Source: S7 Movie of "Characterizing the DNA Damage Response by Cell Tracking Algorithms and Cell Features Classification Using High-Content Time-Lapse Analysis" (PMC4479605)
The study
The authors film living non-malignant human breast epithelial cells (MCF10A) before and after X-rays, and use image analysis to follow the DNA repair protein 53BP1, which forms bright spots (foci) in the nucleus, including after irradiation. The cells stably express 53BP1-mCherry and the nuclear marker histone H2B-GFP.

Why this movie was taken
It shows the tracking of individual foci in one cell given 200 cGy (2 Gy). Grey levels appear to be the 53BP1-mCherry signal, as a maximum projection of a Z-stack (20x objective, 1.25 µm steps). The nucleus was centred and registered to remove its own small shifts and rotations. Coloured circles and numbers mark individual foci; coloured lines are their tracks. Foci were tracked by hand. Frame 1 is the first frame after irradiation; frames are 5 min apart at first (roughly the first hour), then 15 min apart. There is no printed clock or scale bar.

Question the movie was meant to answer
How do individual 53BP1 foci behave inside the nucleus after this dose, and how far do they move?

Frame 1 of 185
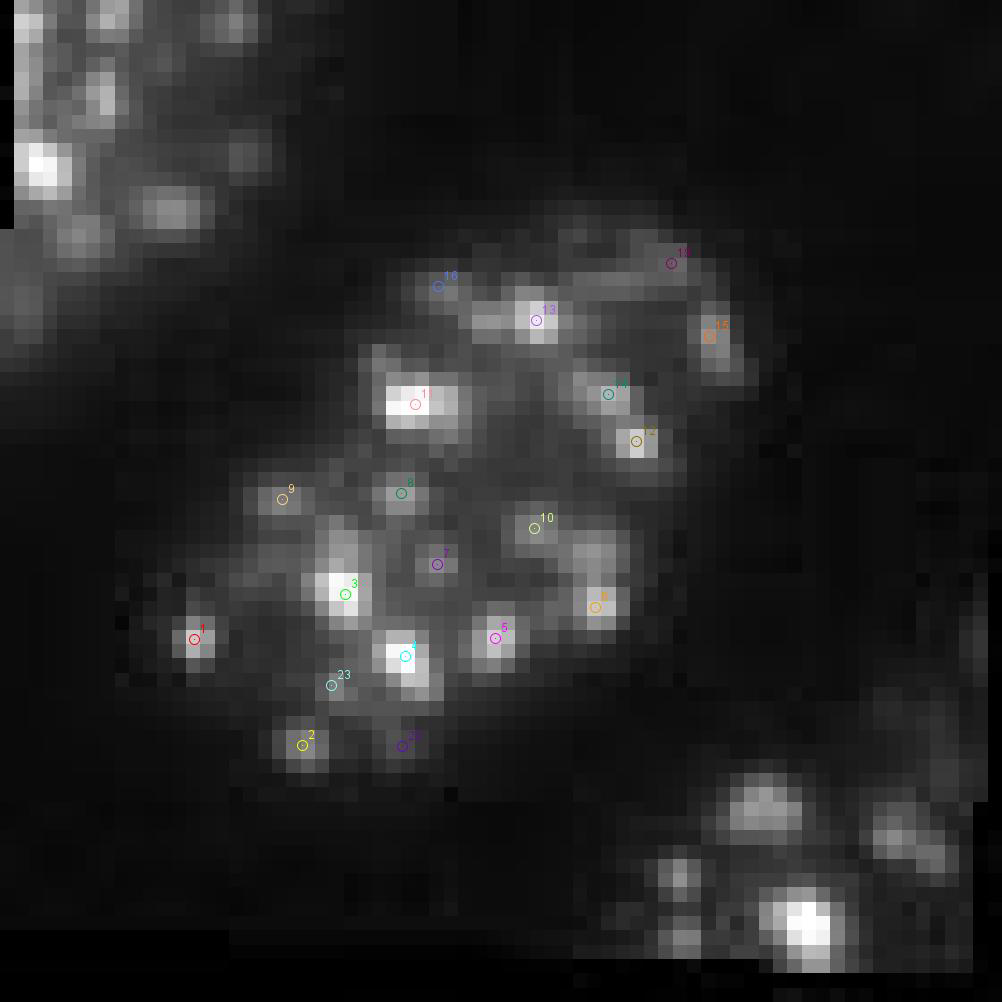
This MCF10A nucleus is already responding to DNA double-strand breaks left by 2 Gy of X-rays. In work on other cells, the kinase ATM marks chromatin around a break by phosphorylating H2AX, MDC1 then recruits the ubiquitin ligases RNF8 and RNF168, and 53BP1 binds the resulting ubiquitinated H2A together with methylated H4. There 53BP1 limits resection of the DNA ends and favours end joining, and its foci usually disperse as repair finishes. A focus therefore reports a modified chromatin domain around damage, not the bare break.

In this first frame after exposure, 53BP1-mCherry is concentrated in about nineteen marked foci over a dim nucleoplasmic pool, and the two neighbouring nuclei carry foci too. The foci differ in strength: 3, 4 and 11 are bright and broad, while 7, 16 and 23 barely exceed the pool, probably because they are still recruiting protein or hold less damage. Some bright ones may predate irradiation, since unirradiated cells also form 53BP1 bodies; this frame cannot tell. Elongated foci such as 11 may be several sites overlapping in the projection.

The experiment asks whether these domains stay anchored in chromatin, wander, merge or dissolve as repair proceeds.

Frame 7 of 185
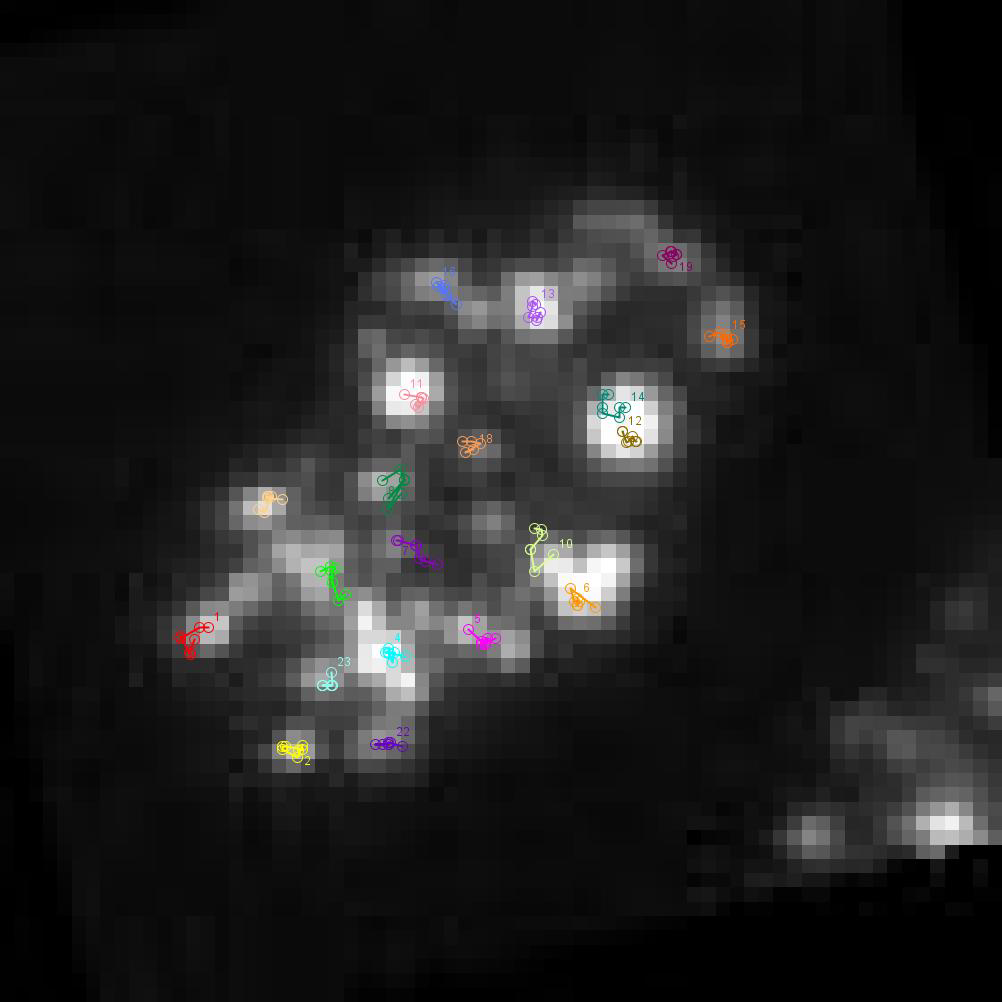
Over about 30 minutes, this nucleus is still loading 53BP1 onto damaged chromatin. Foci 6, 16 and 22 have strengthened, and focus 18 becomes trackable from about the third frame. The nucleoplasmic pool between foci looks no brighter, consistent with recruitment from existing protein, though display scaling and focus limit that reading. Spreading of the ATM-driven histone marks probably adds binding sites. Focus 7 remains faint, so not every site gains protein equally.

Foci 12 and 14 started as separate, modest spots, drew closer, formed an elongated patch and are now one bright, rounded domain. The damaged domains may have clustered or fused, as reported for 53BP1 elsewhere, but growth of two neighbours or overlap in depth could look the same. Focus 11 has also become rounder.

Most tracks are short tangles about a focus width or less across, as expected for chromatin jostling locally while tethered. Focus 10 strays farther, toward 6.

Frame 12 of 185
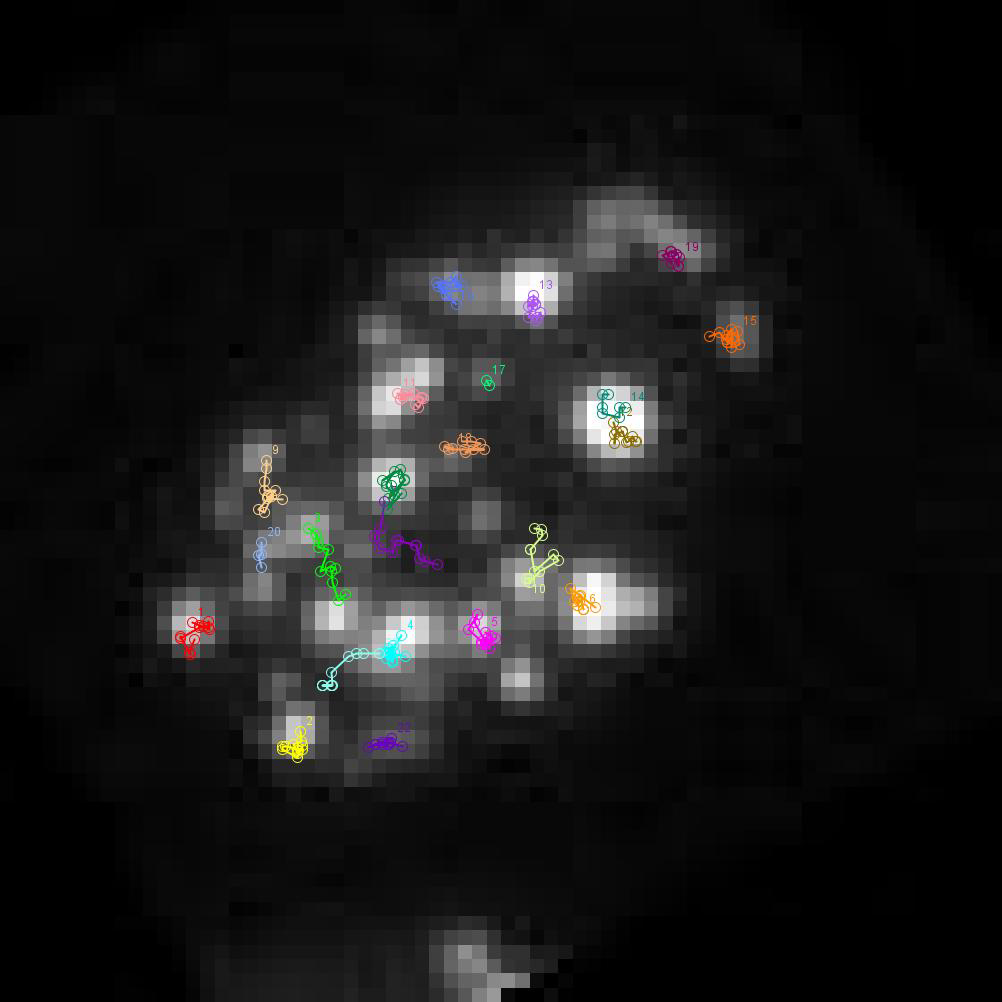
Damaged chromatin is still being rearranged as 53BP1 binds it, over roughly the next 25 minutes. Focus 23 shifts steadily into focus 4 and is no longer distinct. Focus 7 travels up to focus 8, which brightens sharply in the last frames; 7 was so faint that fresh recruitment at 8 probably contributes too. The 12/14 domain stays single and compact and only track 12 continues, which favours clustering over chance overlap, though depth remains unresolved.

Domains also come apart. Focus 11 is two-lobed again, so its earlier rounding was not lasting fusion, and an unmarked focus beside 5 now stands clear. Focus 3 moves steadily away from 4, perhaps carried by local chromatin or by leftover nuclear deformation. Most others, such as 13, 15 and 19, stay confined.

Weak foci 20 and then 17 become trackable, suggesting that some sites accumulate 53BP1 late or were previously hidden by brighter neighbours.

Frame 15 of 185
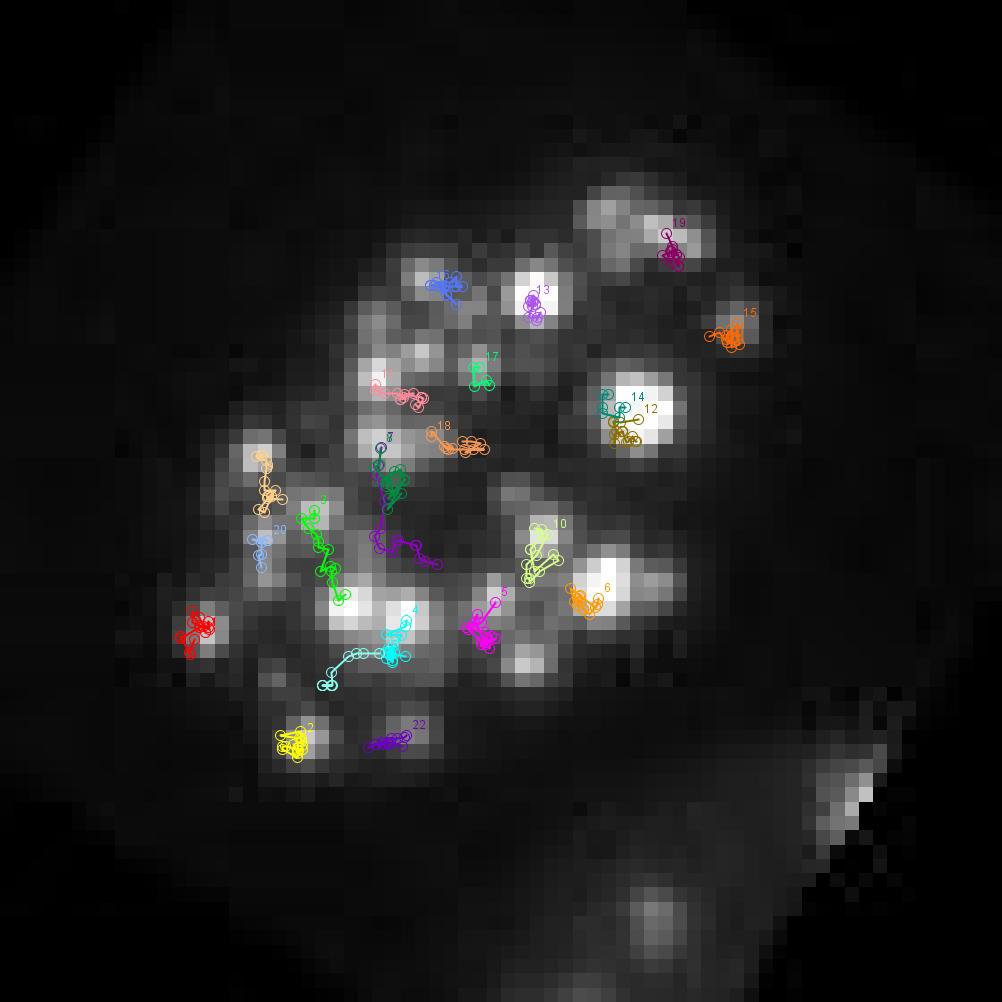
The nucleus keeps remodelling its damaged chromatin about an hour or more after exposure, over roughly 45 minutes, with few foci lost. Tracks 7 and 8 now coincide and move on together, which supports clustering. Yet their shared domain dims and broadens, so the sharp brightening I noted at 8 was not sustained; turnover, loosening or a depth change could explain that.

The lobes of focus 11 separate into distinct spots, and the arc beside 19 resolves into lobes, so nearby domains can stay physically independent. Focus 17 strengthens, consistent with late 53BP1 recruitment. A bright focus persists near the start of track 3 while the tracked spot away from it is weaker, so that long track may follow a fragment or a neighbour.

Foci 8, 11 and 18 shift to the same side, away from the centre, suggesting shared nuclear deformation or residual registration error. Focus 10 turns back toward its start, as expected for tethered chromatin.

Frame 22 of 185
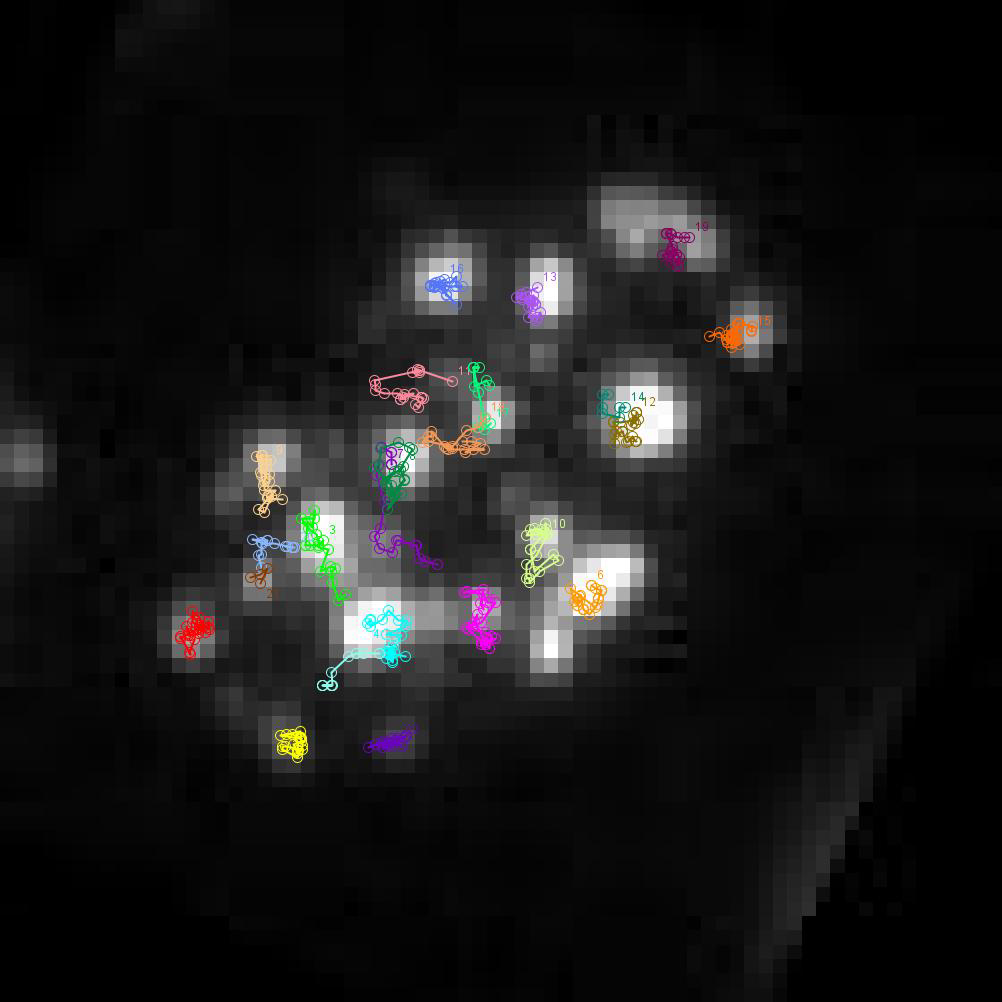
Damage domains are becoming fewer and more compact over about 1 h 45 min, as this nucleus starts to clear weak sites and keeps clustering others. Focus 17 drops toward 18 and both tracks end in one brighter spot. Focus 20 crosses into focus 3, which brightens strongly, so 3 is no longer the weak fragment I suspected. The bright neighbour left behind by 3 draws into 4, forming one patch. Focus 21 becomes trackable near where 20 was.

The sites around 11 fade away as its track swings toward 17/18. Probably some breaks there are repaired and 53BP1 is released, though joining the neighbour could also remove a spot. Focus 22 dims, while 16 becomes brighter and more compact, so sites are not resolving in step.

Foci 7 and 8 stay together and tighten again, making their earlier loosening transient. Foci 1, 2 and 16 remain tightly confined, so clustering is local rather than nucleus-wide wandering.

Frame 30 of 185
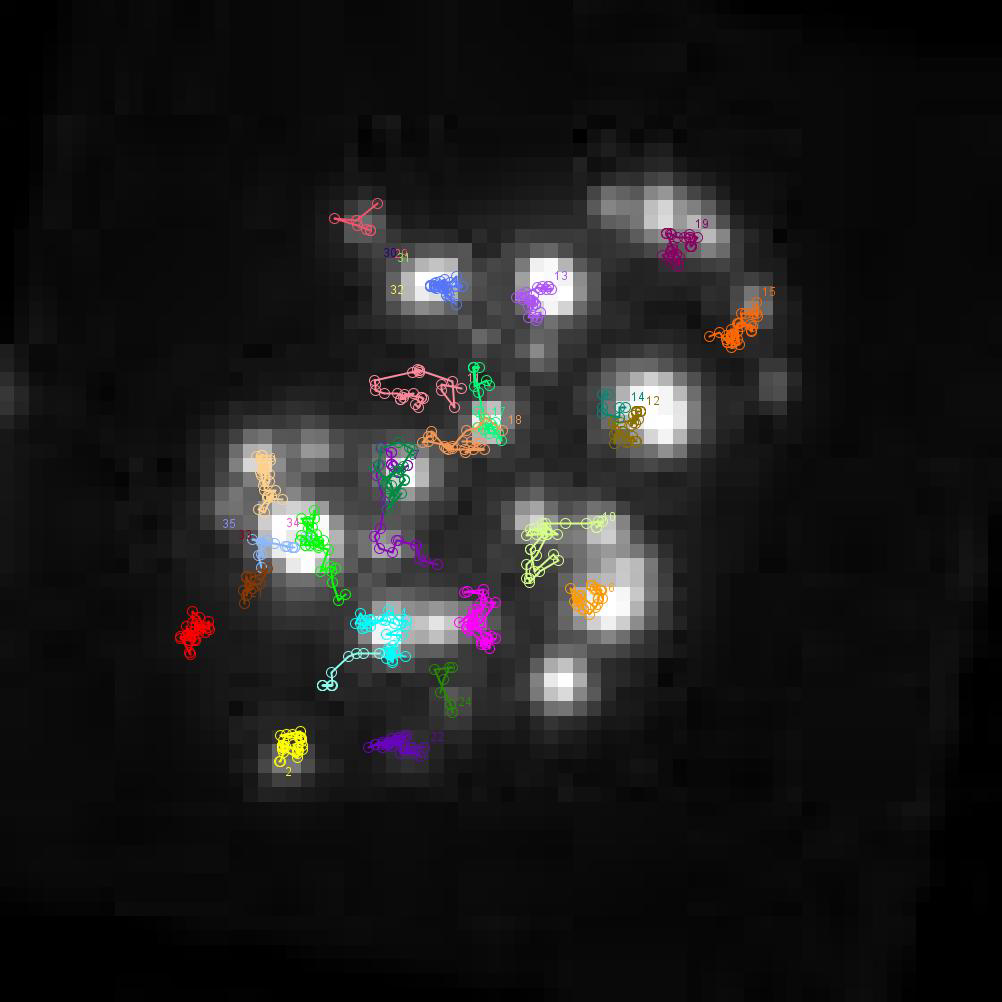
Over about two hours, this nucleus is finishing some repair sites while others keep a large 53BP1 domain. Focus 1 fades in place with no bright neighbour to absorb it, so this is the clearest sign yet that a site has released 53BP1, probably after repair, though loss from focus is possible. Focus 21 also fades, but it lies near 3 and could have joined it.

The large domains behave as soft, changeable assemblies. A bright band briefly links 3 to 4, then thins as 3 compacts, and a separate lobe now stands between 4 and 5, so the patch I described at 4 was not a lasting fusion. Track 10 reaches toward 6 while a spot persists where 10 had been, suggesting splitting or a neighbour taking over the track. The lobe below 6 rounds up and moves away. By contrast, 12/14 and 17/18 remain joined.

Weak sites such as 24 and one outside 16 appear hours after exposure; they may be late damage, slow recruitment, fragments, or sites entering focus.

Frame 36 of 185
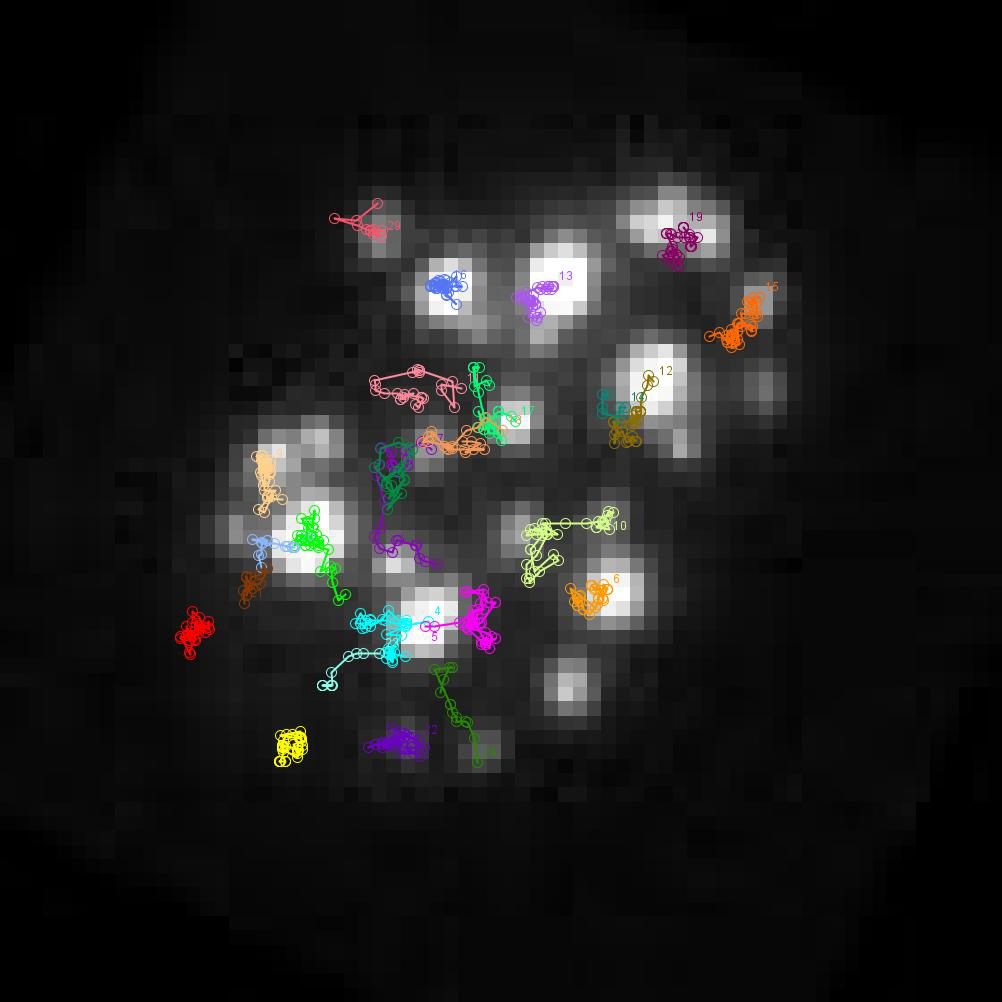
Over about 90 minutes, this nucleus continues to clear some damage domains while consolidating others. Focus 2 fades in place by the middle of the interval with no neighbour to absorb it, much as focus 1 did, so 53BP1 has probably been released there after repair. The 7/8 domain also dims sharply, leaving a faint spot that shifts toward 17. The domain at 6 shrinks and loses its bridge to 10, and 10 and the lobe below 6 weaken, consistent with gradual loss of 53BP1.

Foci 4 and 5 draw together into one bright, compact domain; the separate lobe I placed between them was probably 5 itself on its way in. In contrast, focus 12 moves off and a small spot splits from its trailing side, so the 12/14 domain was probably clustered rather than fully fused.

Weak focus 24 travels outward to beside 22, farther than most, perhaps because its chromatin is less constrained. Focus 13 remains strong and broadens, marking damage not yet resolved.

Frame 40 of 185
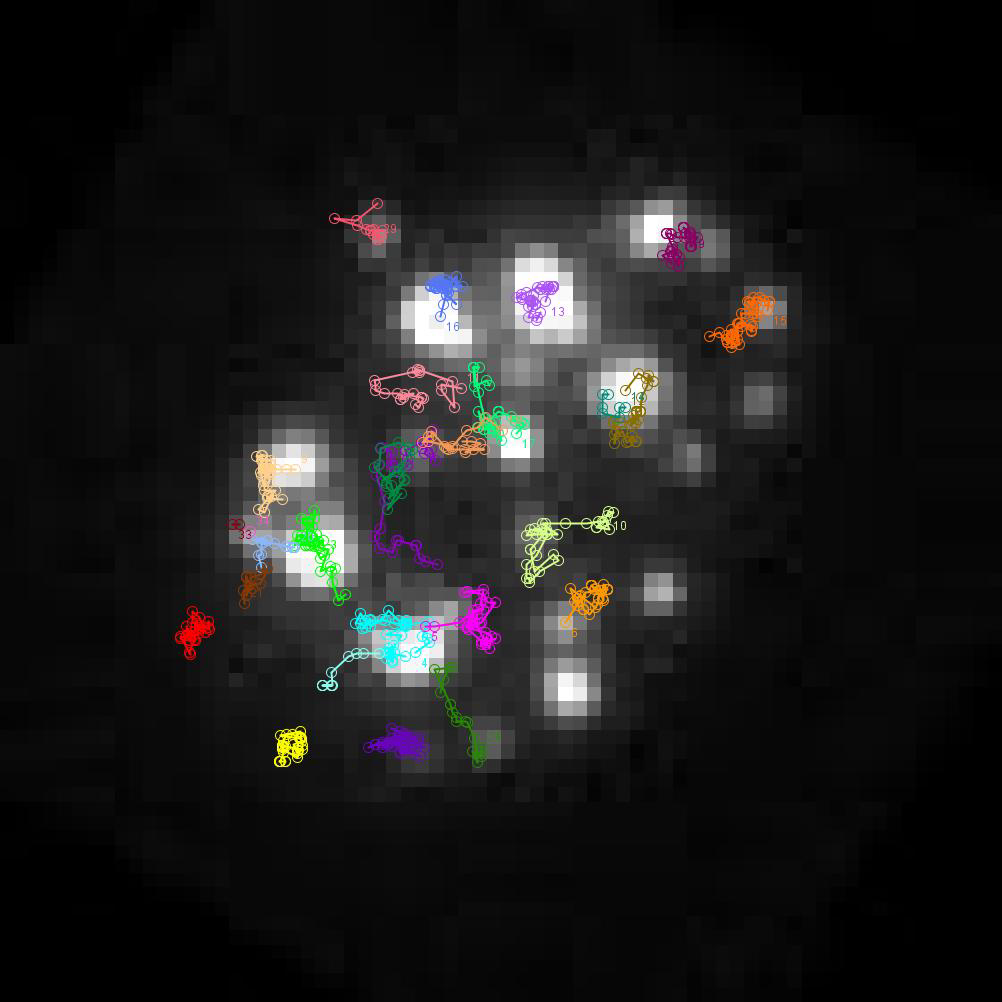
Over about an hour, this nucleus keeps dismantling some damage domains while others stay loaded with 53BP1. Focus 6 changes most: the compact domain dims and stretches within about 30 minutes, then parts into two weak spots, one still tracked as 6. Probably several damaged sites clustered there are losing 53BP1 and separating. The lobe below 6 brightens again, so the weakening I took for gradual loss was not sustained; renewed binding or a depth change could explain it.

The 7/8 remnant weakens nearly in place, consistent with 53BP1 release after repair, although 17 brightens slightly nearby and could have absorbed it. Focus 22, which had already lost most of its signal some hours earlier, flickers just above the nucleoplasmic pool with no net change, so it says nothing new about repair. Focus 10 also fades.

Elsewhere domains condense: the two lobes at 9 become one bright spot, and 16 enlarges as it shifts inward. Focus 12 moves back toward 14's old position, but its split-off spot stays separate, supporting clustering rather than full fusion. Foci 13 and 3 remain bright, so repair still progresses unevenly.

